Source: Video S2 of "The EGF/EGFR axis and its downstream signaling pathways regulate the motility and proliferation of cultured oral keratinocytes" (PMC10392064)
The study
The authors grow primary human oral keratinocytes, taken from oral mucosa of patients having minor dentoalveolar surgery (passages 2 to 5), without serum or feeder cells. They vary the growth supplements or add inhibitors of signalling proteins, then measure movement of cells and colonies by optical flow, and population doubling time by cell counts.

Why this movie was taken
It is one of the comparison conditions for the inhibitor experiments. Cells are in basal medium (EpiLife with bovine serum albumin and antibiotics) plus 1 ng/mL epidermal growth factor (EGF), with no inhibitor. Companion movies show basal medium without EGF, or EGF plus one inhibitor. Single panel, greyscale transmitted light with a phase-contrast appearance, no fluorescent marker; 4x objective on a BioStudio-T imaging platform. Per the methods, one image every 15 min for 24 h; no clock or scale bar is visible in the frames supplied.

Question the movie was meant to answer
How do the cells move, how are they arranged, and how does the culture change over a day in this medium?

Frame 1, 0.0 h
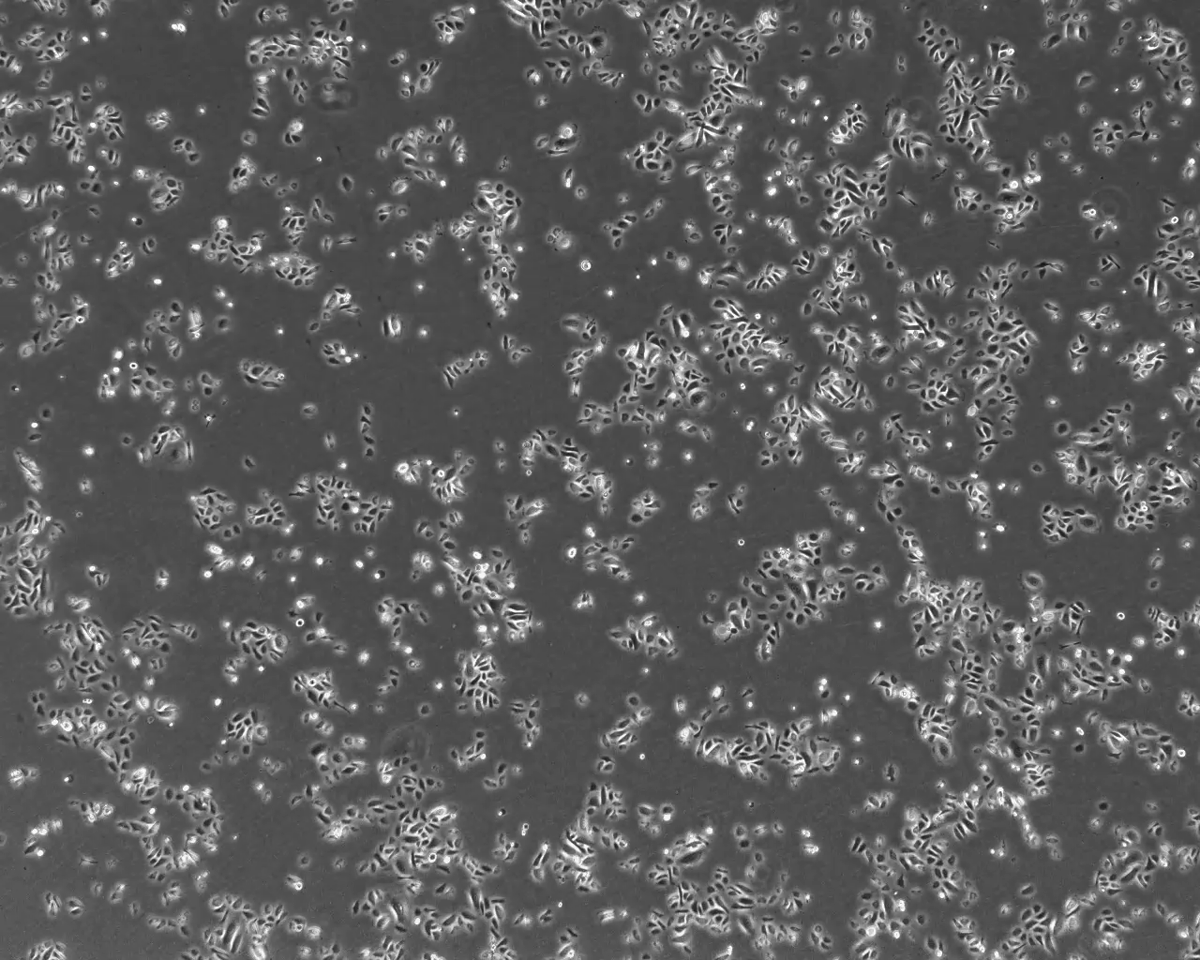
These are primary oral keratinocytes, the epithelial cells that line the mouth and renew and re-cover it after injury. In culture they grip the substrate through integrins, crawl by pushing out actin-driven lamellipodia, and hold neighbours through cadherin junctions. EpiLife is usually used at low calcium, which keeps keratinocytes proliferative and their junctions loose, so cells in a colony can probably still slide past one another. EGF is the only growth factor added here. In other keratinocyte work, its receptor drives ERK, PI3K and Src-family signalling, which promotes both motility and division. With no inhibitor present, this culture shows what EGF alone supports, the reference for the companion movies.

At the start the culture is subconfluent. Most cells have attached and spread, and they sit in small irregular islands and short chains, with singles and pairs between them and wide bare substrate to move into. Within islands, compact polygonal cells lie beside spindle-shaped ones and a few broader, flatter cells, and narrow gaps remain between many neighbours, which fits loose contact rather than a sealed sheet. Scattered rounded, phase-bright cells could be dividing, poorly attached or dying; one frame cannot separate these. Nor can it show whether the islands formed by division or by cells gathering.

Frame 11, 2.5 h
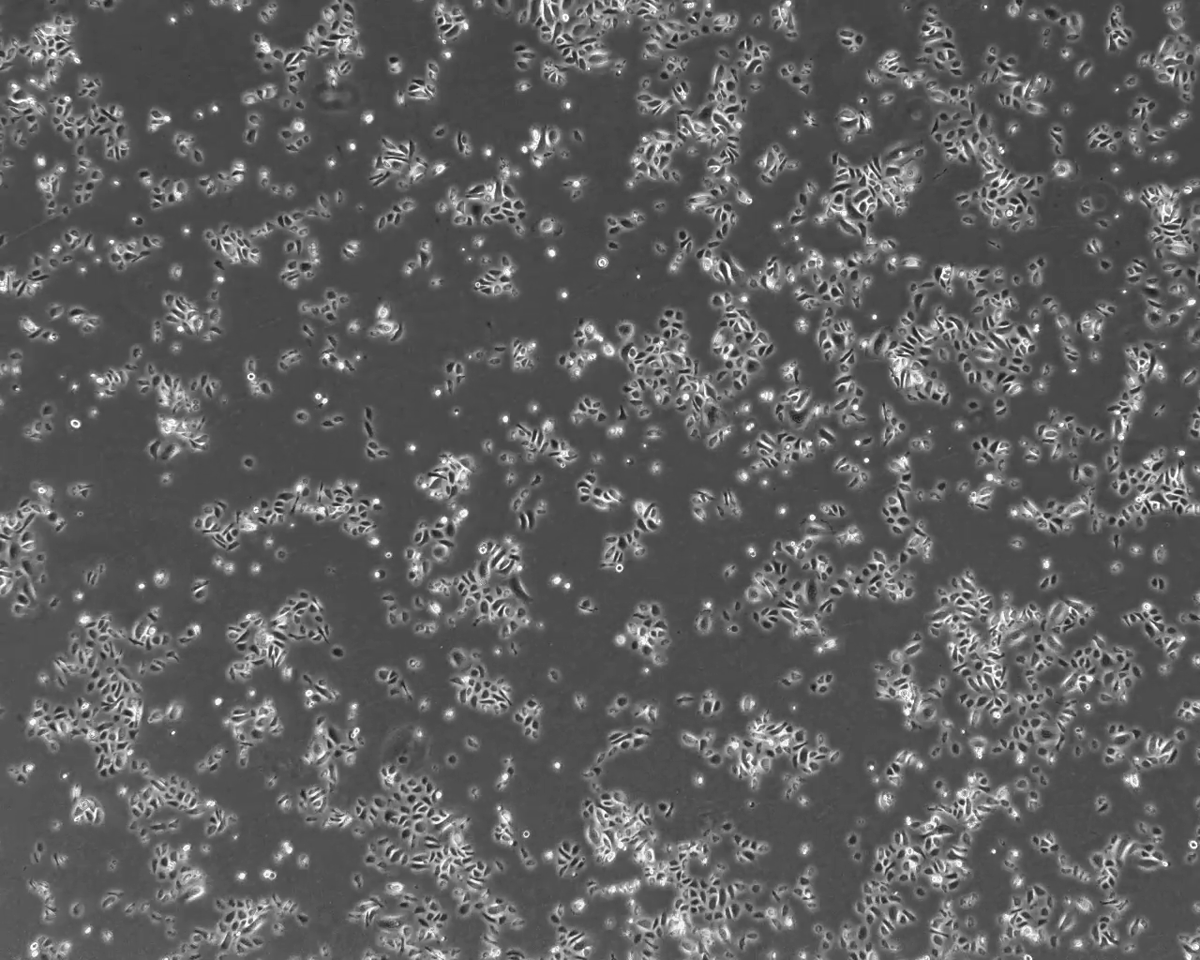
The keratinocytes are crawling actively, and their islands are being rebuilt within a couple of hours. Marks on the dish stay put while cell groups shift in different directions, so this is migration rather than drift. Small neighbouring clusters meet and merge, thin bridges of cells break or re-form elsewhere, and several groups end up more compact, with little net filling of the bare substrate. A few short chains barely move, so motility is uneven.

This is too fast for division to explain, so cell gathering clearly contributes to island shape, which the first frame could not show. Cells probably pull themselves along with lamellipodia, kept active by EGF receptor signalling, and stay together when they collide because cadherin contacts form. Those contacts seem weak enough to let cells change position, since spindle-shaped and polygonal cells remain mixed and islands keep changing outline. How much of this motility depends on EGF needs the companion movie without it.

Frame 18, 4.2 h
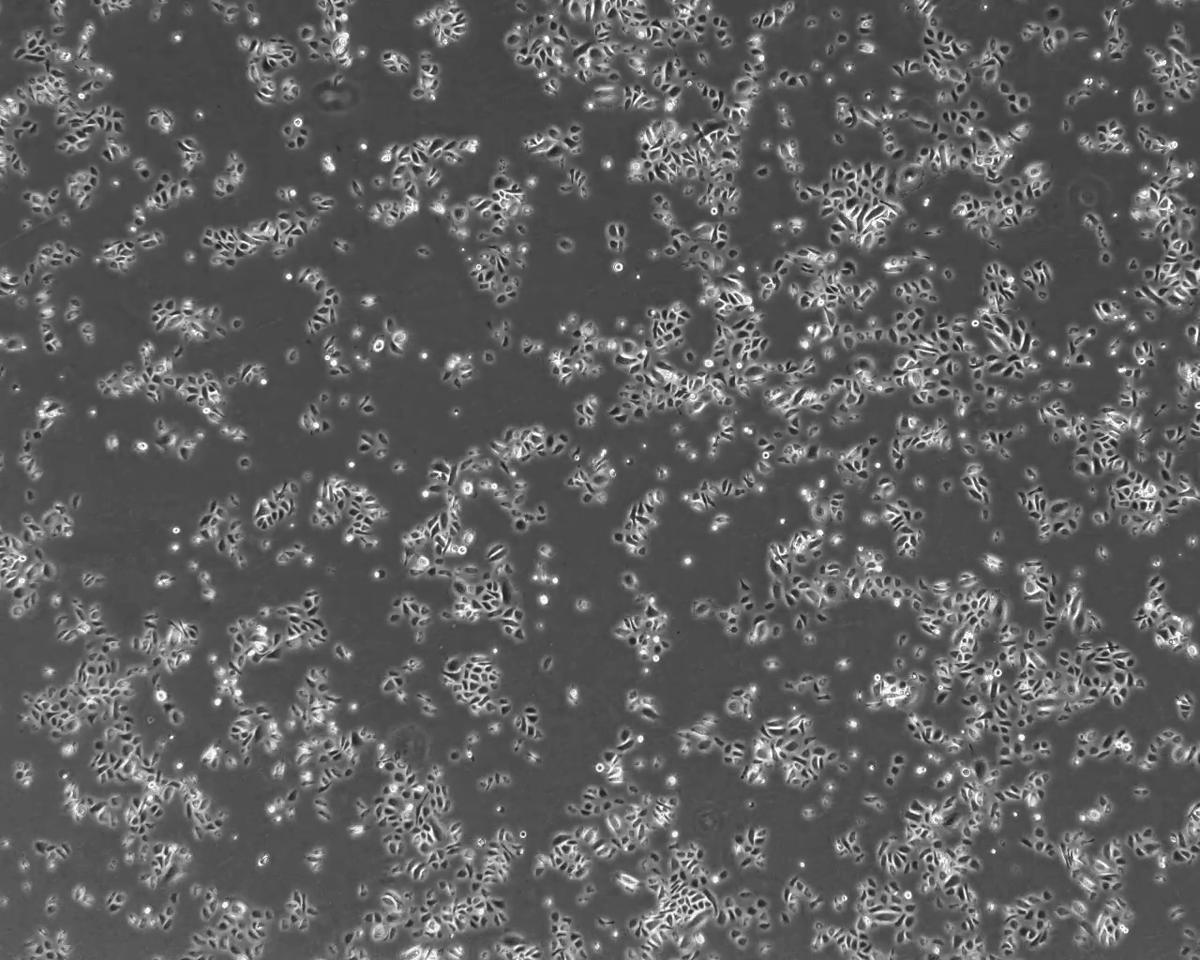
The keratinocytes keep exchanging neighbours at a steady pace, so their islands behave as temporary gatherings rather than fixed colonies. One long chain splits into separate compact groups while an arc of cells links two clusters nearby. In the densest region, a tightly crowded, phase-bright patch loosens and its cells spread into a band joining adjacent islands, and a neighbouring file of cells shifts and merges with a larger island. Crowding is therefore reversible, supporting the earlier view that contacts hold cells together but yield easily.

Many cells now lie side by side like rungs, their long axes across the file. This may reflect crawling behind broad lamellipodia at right angles to the long axis, as seen in other keratinocytes, or simply packing along shared edges; individual tracks are needed to decide.

Bare substrate remains extensive, and over a couple of hours motion mainly redistributes cells. A slow gain has nevertheless begun: cells cover about 41% of the field against 37% at the start, with more spread cell bodies too. Scattered rounded cells persist, and some may be dividing.

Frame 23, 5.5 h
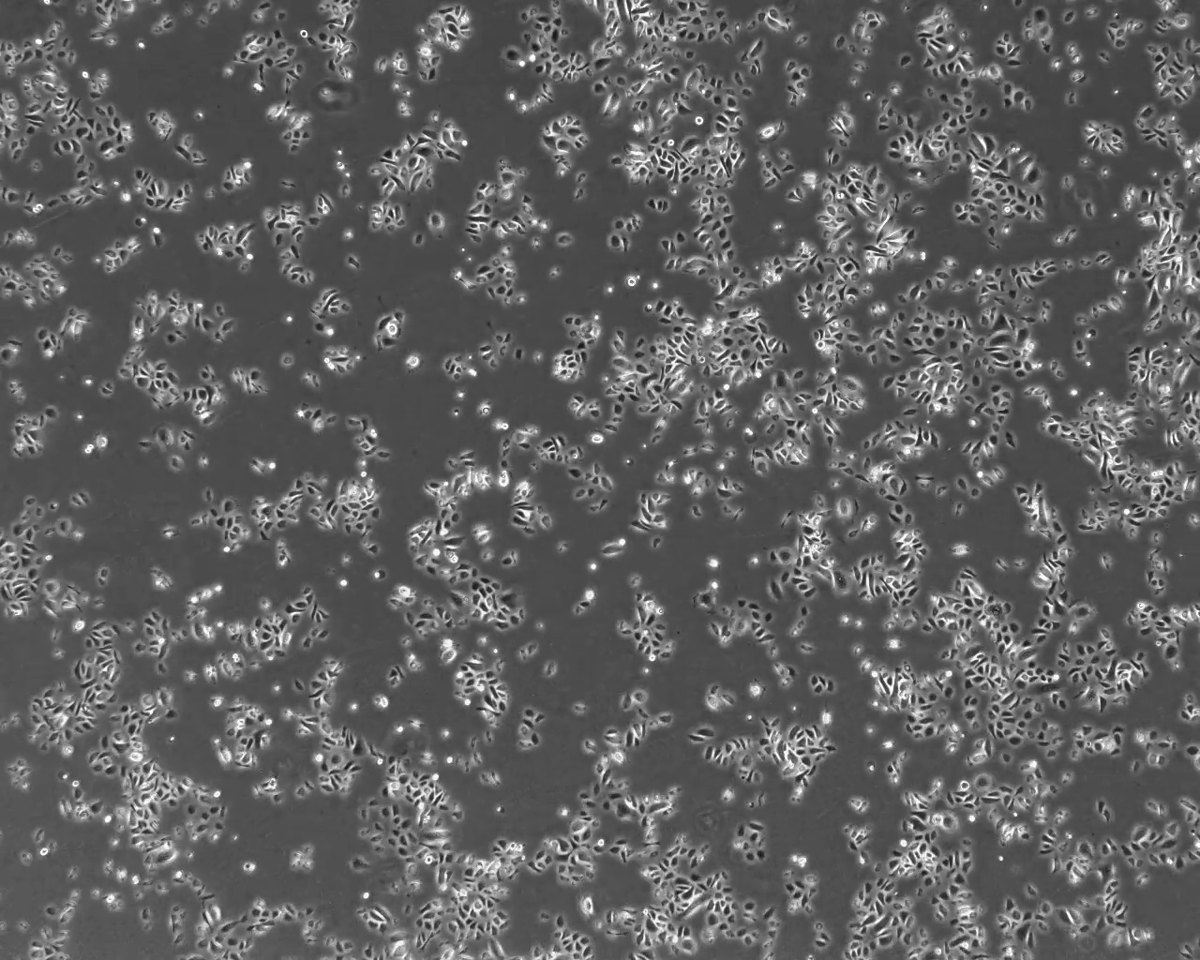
The keratinocytes now show locally collective movement: neighbouring cells travel together for tens of minutes, so whole groups merge while gaps open beside them. In the crowded part of the culture, scattered small groups draw together within about 45 minutes into a broad island, and a wedge of bare substrate widens between it and the next group. The island does not then seal. Its outline keeps changing, and by the end a thin file of cells reaches from near its edge across open substrate. Nearby, a compact cluster is replaced by a long column, with many cells lying across it. This fits movement at right angles to the cells' long axis, but does not prove it.

Cadherin contacts probably transmit enough pull to coordinate neighbours, while EGF-driven crawling keeps breaking and remaking them. Waves of ERK activity coordinate groups in other epithelia (PMC8548211), but nothing here reports ERK. More than half the substrate is still bare, yet cells now cover about 43% of the field against 37% at the start, so a slow net gain runs beneath the faster redistribution.

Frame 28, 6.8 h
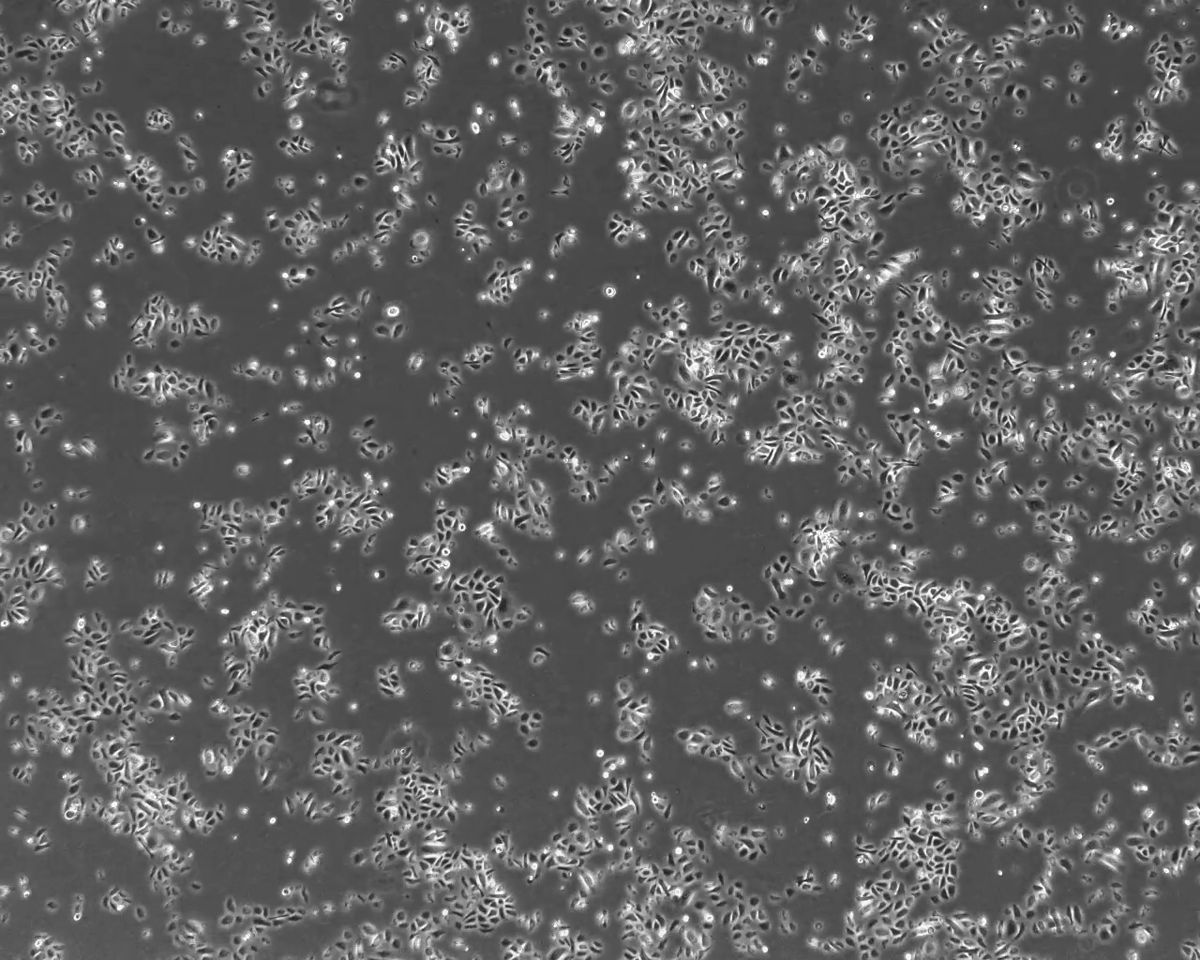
The keratinocytes now loosen the broad island that had gathered earlier and spread it into neighbouring groups, so merging is followed by dispersal within about an hour. The thin file crossing open substrate shortens early into a small cluster beside the island. Over the next hour the island's cells open into strands with gaps between them, and cells increasingly bridge the bare wedge to the next group. Elsewhere, separate clusters join into a long arc while the substrate beside them stays empty.

A tight stack of parallel, elongated cells barely moves for over an hour while its neighbours loosen around it. Side-by-side alignment therefore does not guarantee fast sideways travel, which weakens that reading; these cells may be pulling against one another or held by stronger contacts.

Shortening of the file fits actomyosin tension acting through cadherin contacts, while the dispersal fits protrusive crawling, probably sustained by EGF. The slow gain continues: cells cover about 45% of the field, with roughly a third more spread cells than at the start.

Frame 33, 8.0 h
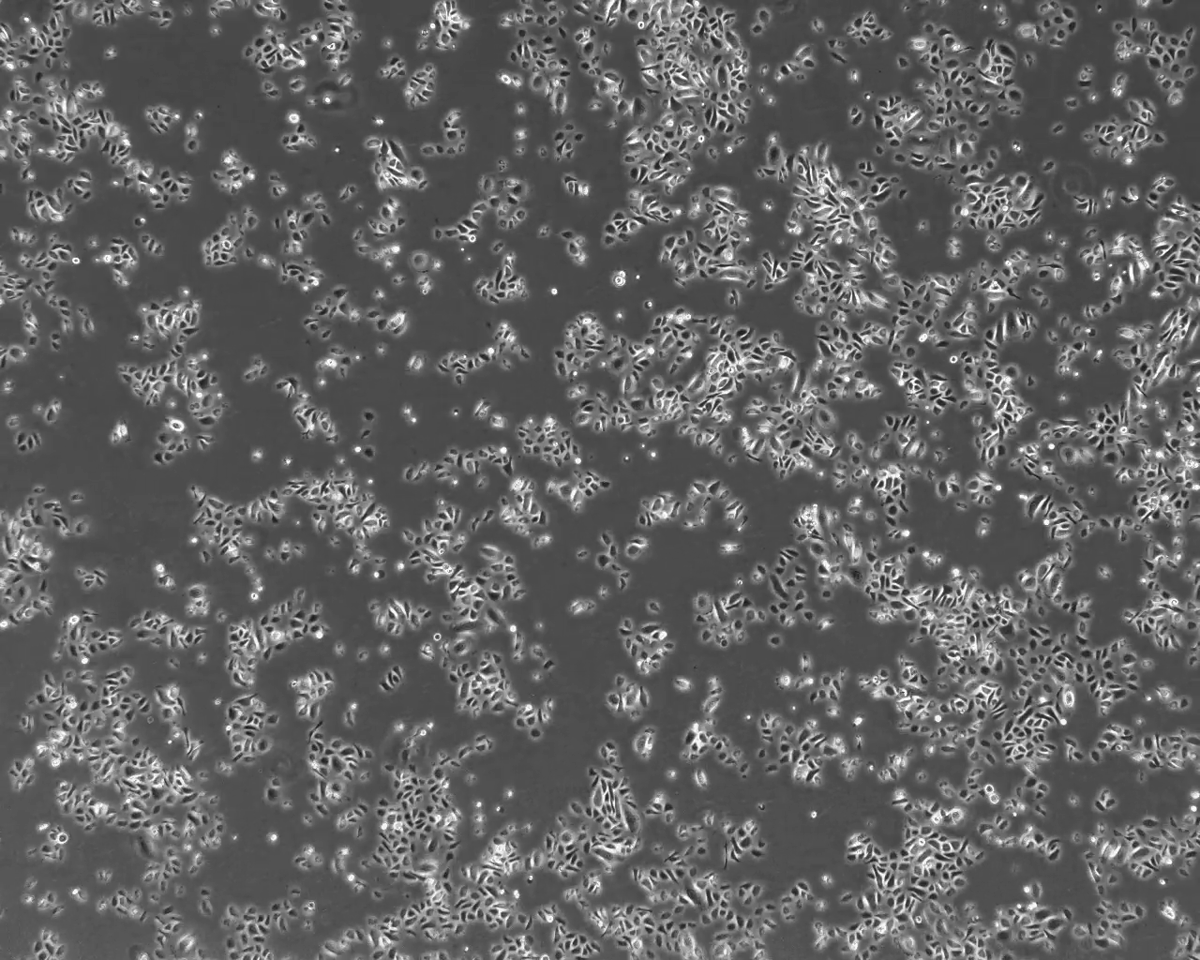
The keratinocytes reassemble into broader islands, reversing part of the recent dispersal. In the dense region, a loosening island spreads sideways, a smaller neighbouring group joins it by about 7.5 h, and it also connects with cells on its far side, so the joined group ends up wider and more evenly filled. A bare channel persists between much of this island and the groups above it. The cells therefore merge along some edges and not others, as expected if cadherin contacts form wherever crawling fronts happen to meet.

Next to the channel, another island draws into a denser column with more elongated, aligned cells. Pulling between neighbours could produce this, as could crowding or shared steering. Farther off, scattered cells link into a thin arch over open substrate.

One cell in the dense region goes through what looks like mitosis: flat and polygonal at 7.2 h, it rounds up at 7.5 h, is a compact phase-bright ball at 7.8 h and a two-lobed doublet at 8.0 h. That orderly sequence fits cytokinesis better than blebbing. Division now has a visible candidate to set beside redistribution, as cell cover reaches about 47%.

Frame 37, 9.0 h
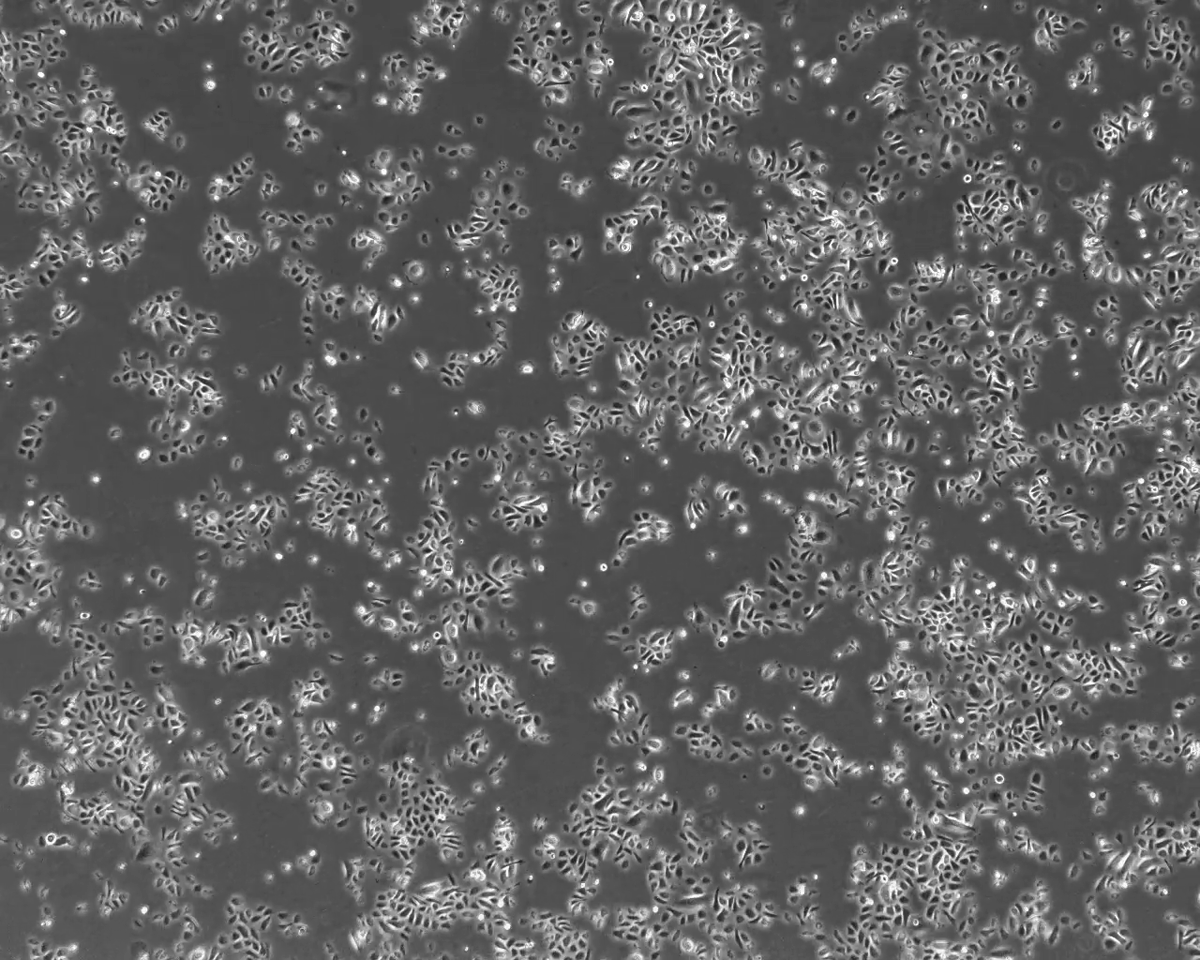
The keratinocytes continue to merge on one side and separate on another, so their islands have no lasting boundary. The broad island spreads into the cells on its far side and into groups beyond the channel, closing part of it, while its near end pulls away as a compact cluster. The dense, aligned column next to the channel loosens by about 8.5 h and mixes with its neighbours, so that alignment was temporary. The thin arch breaks into two small groups, probably because crawling and contraction at its ends overcame the few cadherin contacts between them.

One large, flat keratinocyte at the island's edge barely shifts while smaller cells rearrange around it. In epidermal keratinocyte cultures, large, flattened cells make up terminal colonies that stop growing (PMC3628097); whether this cell is of that kind is a guess.

The dividing doublet loses its sharp outline by 8.2 h, and by 8.5 h only spread, polygonal cells occupy its place, as expected when daughters flatten and rejoin their neighbours. Cells cover about 48% of the field, so slow growth accompanies the much faster redistribution.

